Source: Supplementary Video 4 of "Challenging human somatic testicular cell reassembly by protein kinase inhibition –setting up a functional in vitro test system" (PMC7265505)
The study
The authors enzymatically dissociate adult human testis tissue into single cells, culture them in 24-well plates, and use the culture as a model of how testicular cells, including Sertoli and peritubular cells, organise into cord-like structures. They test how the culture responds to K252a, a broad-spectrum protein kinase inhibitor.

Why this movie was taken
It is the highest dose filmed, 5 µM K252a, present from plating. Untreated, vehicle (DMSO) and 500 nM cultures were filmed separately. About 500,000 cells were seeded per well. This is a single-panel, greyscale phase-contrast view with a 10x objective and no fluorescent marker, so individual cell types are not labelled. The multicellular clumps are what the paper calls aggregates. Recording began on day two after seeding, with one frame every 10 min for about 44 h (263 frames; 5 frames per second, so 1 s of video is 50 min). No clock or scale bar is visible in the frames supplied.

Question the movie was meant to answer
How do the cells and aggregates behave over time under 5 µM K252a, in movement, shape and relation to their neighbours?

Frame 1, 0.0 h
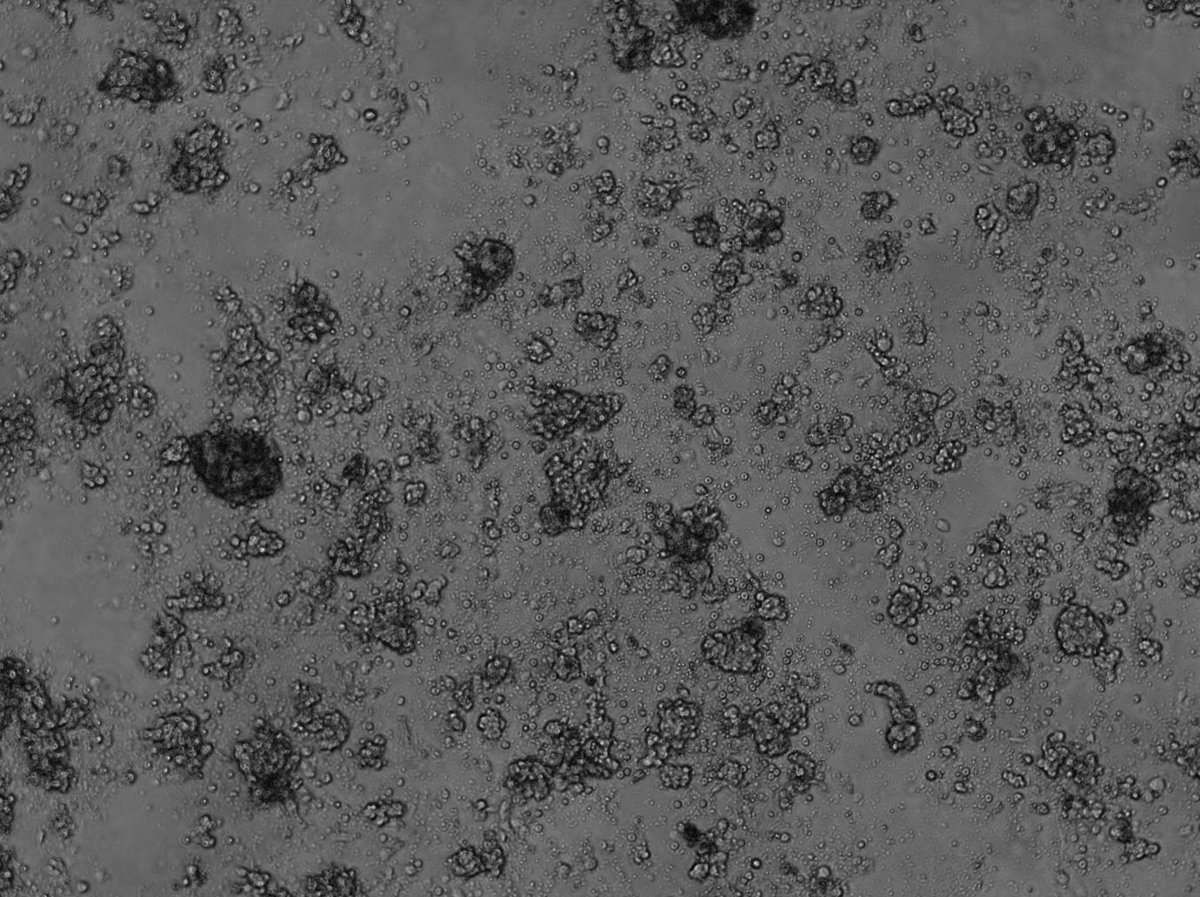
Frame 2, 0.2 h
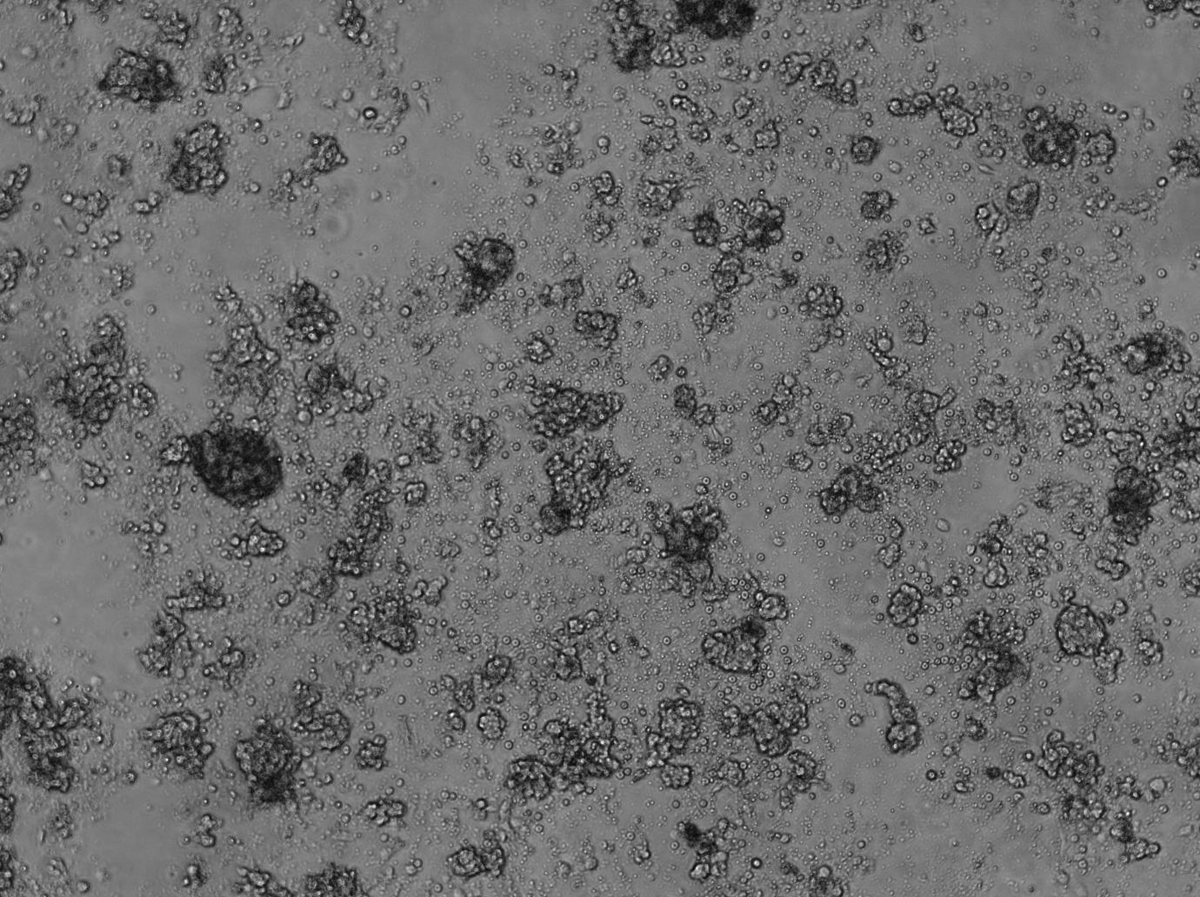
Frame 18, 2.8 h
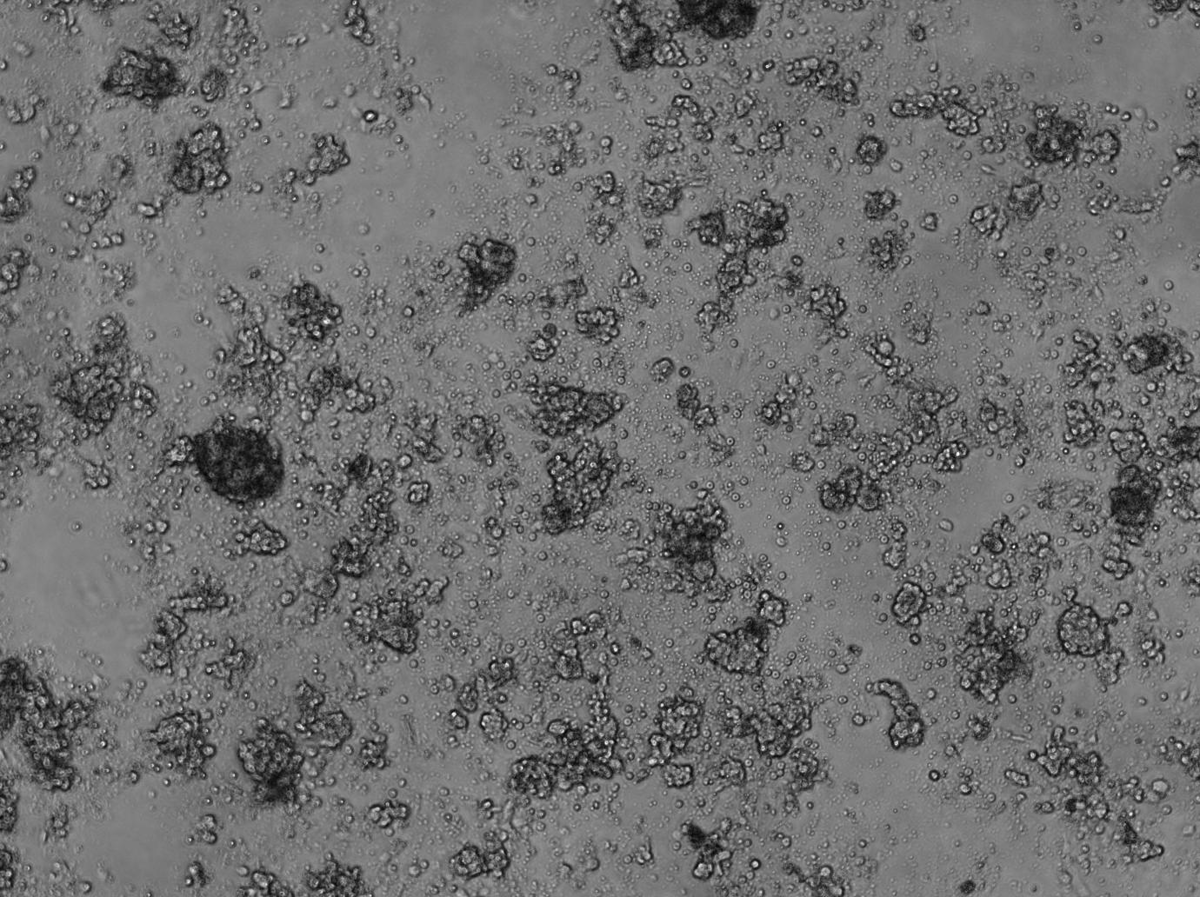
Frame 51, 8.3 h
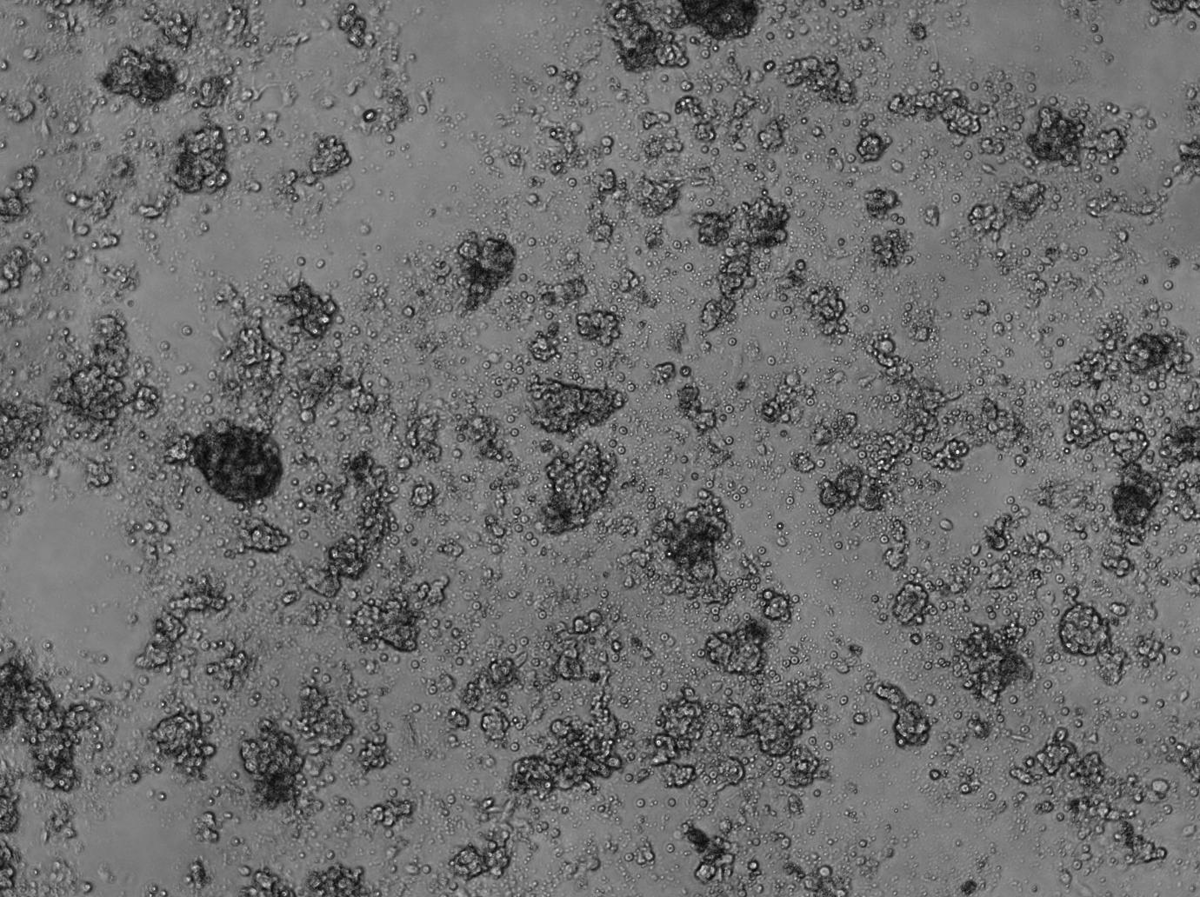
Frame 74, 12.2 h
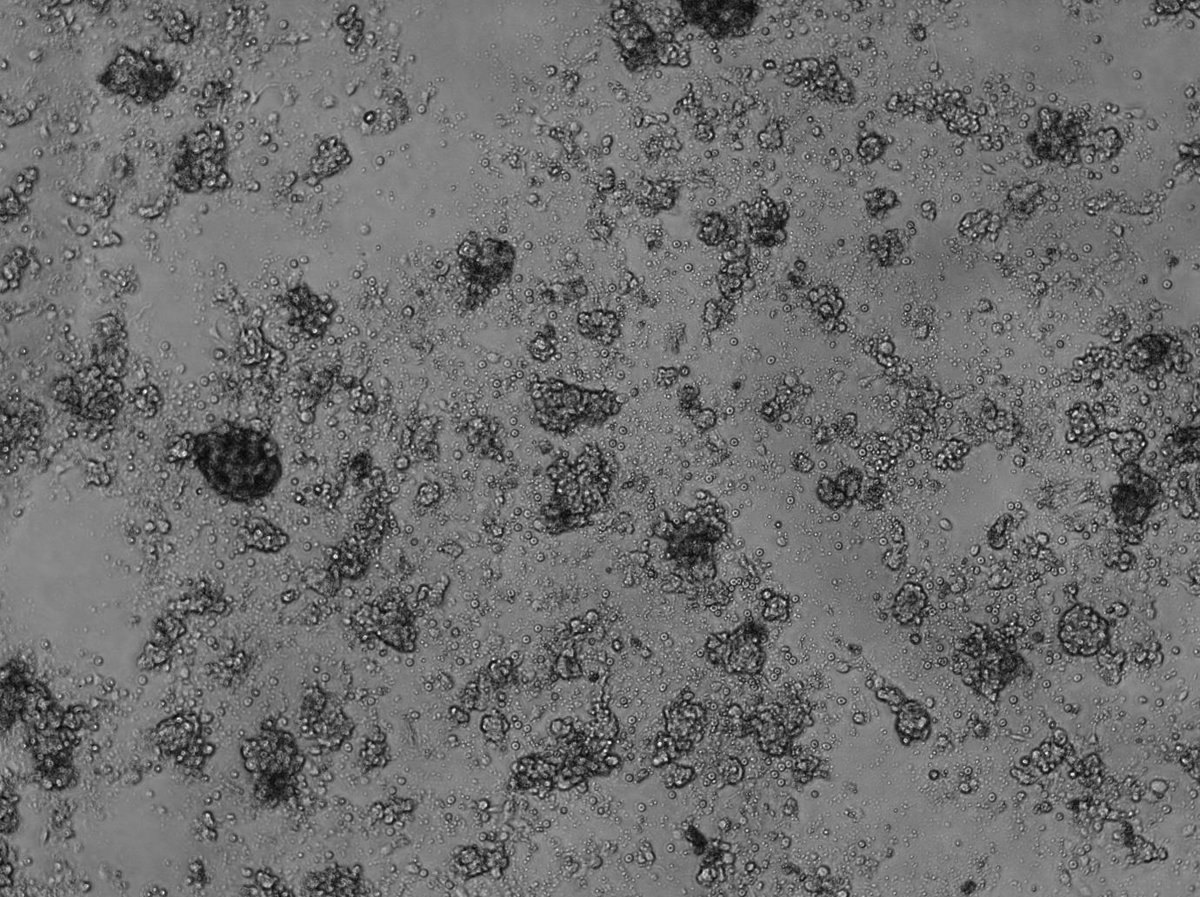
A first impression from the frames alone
Dense aggregate becomes a one-sided teardrop aimed at its small neighbour while that cluster brightens. Seen: a broad oval aggregate narrows only on the side facing the cluster, mostly in the first 20 h. The far side stays round. From about 25 h the cluster at the tip looks brighter and tighter, with a short neck between them. Known: uniform shrinkage of a free aggregate should keep it round. Inference: the contact could be an anchored, tension-bearing junction, as if a remnant of cord-forming pull acts across one contact. Alternatively, the aggregate is a tubule fragment shrinking around a fixed point, or cells are leaving through the neck.

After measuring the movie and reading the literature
Pointed testis cell clump shrinks, mostly far side
Under a high dose of a kinase blocker, one dense clump of human testis cells that was already pointed towards a small neighbour loses about 15% of its outline area over some 40 hours, mainly because its far edge retracts, with no sign of a growing pull at the contact.

First the limits: the test of tension, cutting the neck, cannot be run on a movie; there is no death marker or z-stack; and this is one aggregate in one movie.

In the 5 µM K252a culture a dark aggregate, already pointed at frame 2, touches a small bright cluster. The first reader saw it narrow only on that side and suggested a tension-bearing contact. The shrinkage is real: outline area falls about 15% over 40 h, nearly two thirds of it by 20 h, and this holds at three thresholds.

The direction is mostly the reverse of that described. In the fixed frame the far third loses 29% and the cluster-side third 9%. When the tip is cut at a point that follows the neck, relative width near the tip does not fall, while the far end becomes blunter. Some measurements favour the first reader: with a fixed cut the near half loses more than the far half and the tip narrows by about a tenth, and the lower-left flank retracts about 6 pixels while the upper one stays. So the outline does become a little more pear-like. Eight of eight other aggregates measured show half-to-half drift at least as large, so this is not distinctive.

Texture inside converges on the upper middle of the body, not on the neck, and the cluster moves towards the aggregate. Texture and outline disagree on detail: texture contracts equally on both axes, but the outline shortens more than it narrows. A neck acting as a fixed anchor is unlikely; mutual tension is untested.

The brightening is one refractile spot, clear by about 12 h, not the whole cluster from 25 h. Cluster texture area does not rise, which argues against cell transfer.

Shrinkage is not general. Of 11 aggregates listed at 5 µM, five stay within 3%, three grow, and three, this one included, end at 0.86-0.88. At 500 nM, 4 of 13 lose 6-25%, roughly. Cell loss is a serious alternative: the 48 h viability figure shows the lowest means at 5 µM, though not significantly, and the movie starts later.

The best reading is slow compaction or consolidation of an asymmetric aggregate. Cause is unknown. The source paper calls these aggregates still and rigid and traces none over time; all six figures were viewed. Spheroids that shrink along with their necks are known. What is left is a small exception to stillness. Area traces across the seven 5 µM recordings, with a death stain, would settle it.

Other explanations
1. Anchored tension across the contact: about 7%. For: mild near-tip narrowing with a fixed cut; cluster and aggregate approach each other. Against: the neck is not the fixed point; relative taper is flat with moving cuts; a lower clump with no visible bridge also drifts up 4-8 px. The needed test, cutting the neck, cannot be run.
2. Cell loss or death, including drug toxicity, as the main cause: about 20%. For: at 48 h the 5 µM group has the lowest mean viability (about 66% against 75-80%) and attachment of viable cells (about 81% against 94-98%), one experiment near 52%, though the paper finds no significant difference. The movie starts after day two. Against: no direct evidence in the pixels.
3. Tilt or focus as main cause: about 6%. For: sharpening early. Against: area keeps falling later, 5444->5141 px after 20.7 h.
4. Cells leaving through the neck: about 2%. Against: cluster texture area does not rise.
5. A tubule fragment shrinking: compatible with the main reading; identity unlabelled.

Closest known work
Nearest opened: PMC7387529 (passage only): 3-day-old human-cell spheroids go on compacting, so neck and body shrink together during fusion. Same: shrinkage with a shrinking neck. Differs: other cell types, no kinase inhibitor. PMC7265505, the source (opened): same cultures; compaction in controls, stillness at 5 µM; no traces. PMC6023212 (keyword read; only reference-list hits): a lead. PMC7370299 (not opened; abstract): ovarian cancer aggregates contract over 24 h. PMC10403547 (not opened; abstract): a Rho kinase inhibitor delays segregation. Source reference 16 was not found. Left as new: only that one aggregate in this 5 µM movie shrinks about 15%.

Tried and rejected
Narrowing only on the cluster side (rejected; only mild near-side narrowing with a fixed cut). Neck as fixed anchor (rejected). Area transfer (rejected). Whole-cluster brightening from 25 h (rejected). My earlier statements that the outline keeps its shape and that most other large aggregates are stable were too strong and are withdrawn. The ray analysis of a check cut about 20 px of tip, so only its flank and far-side values are used. The affine fit of a check mixed in neighbouring clumps and was dropped. Area traces of loose or touching clumps are unreliable.

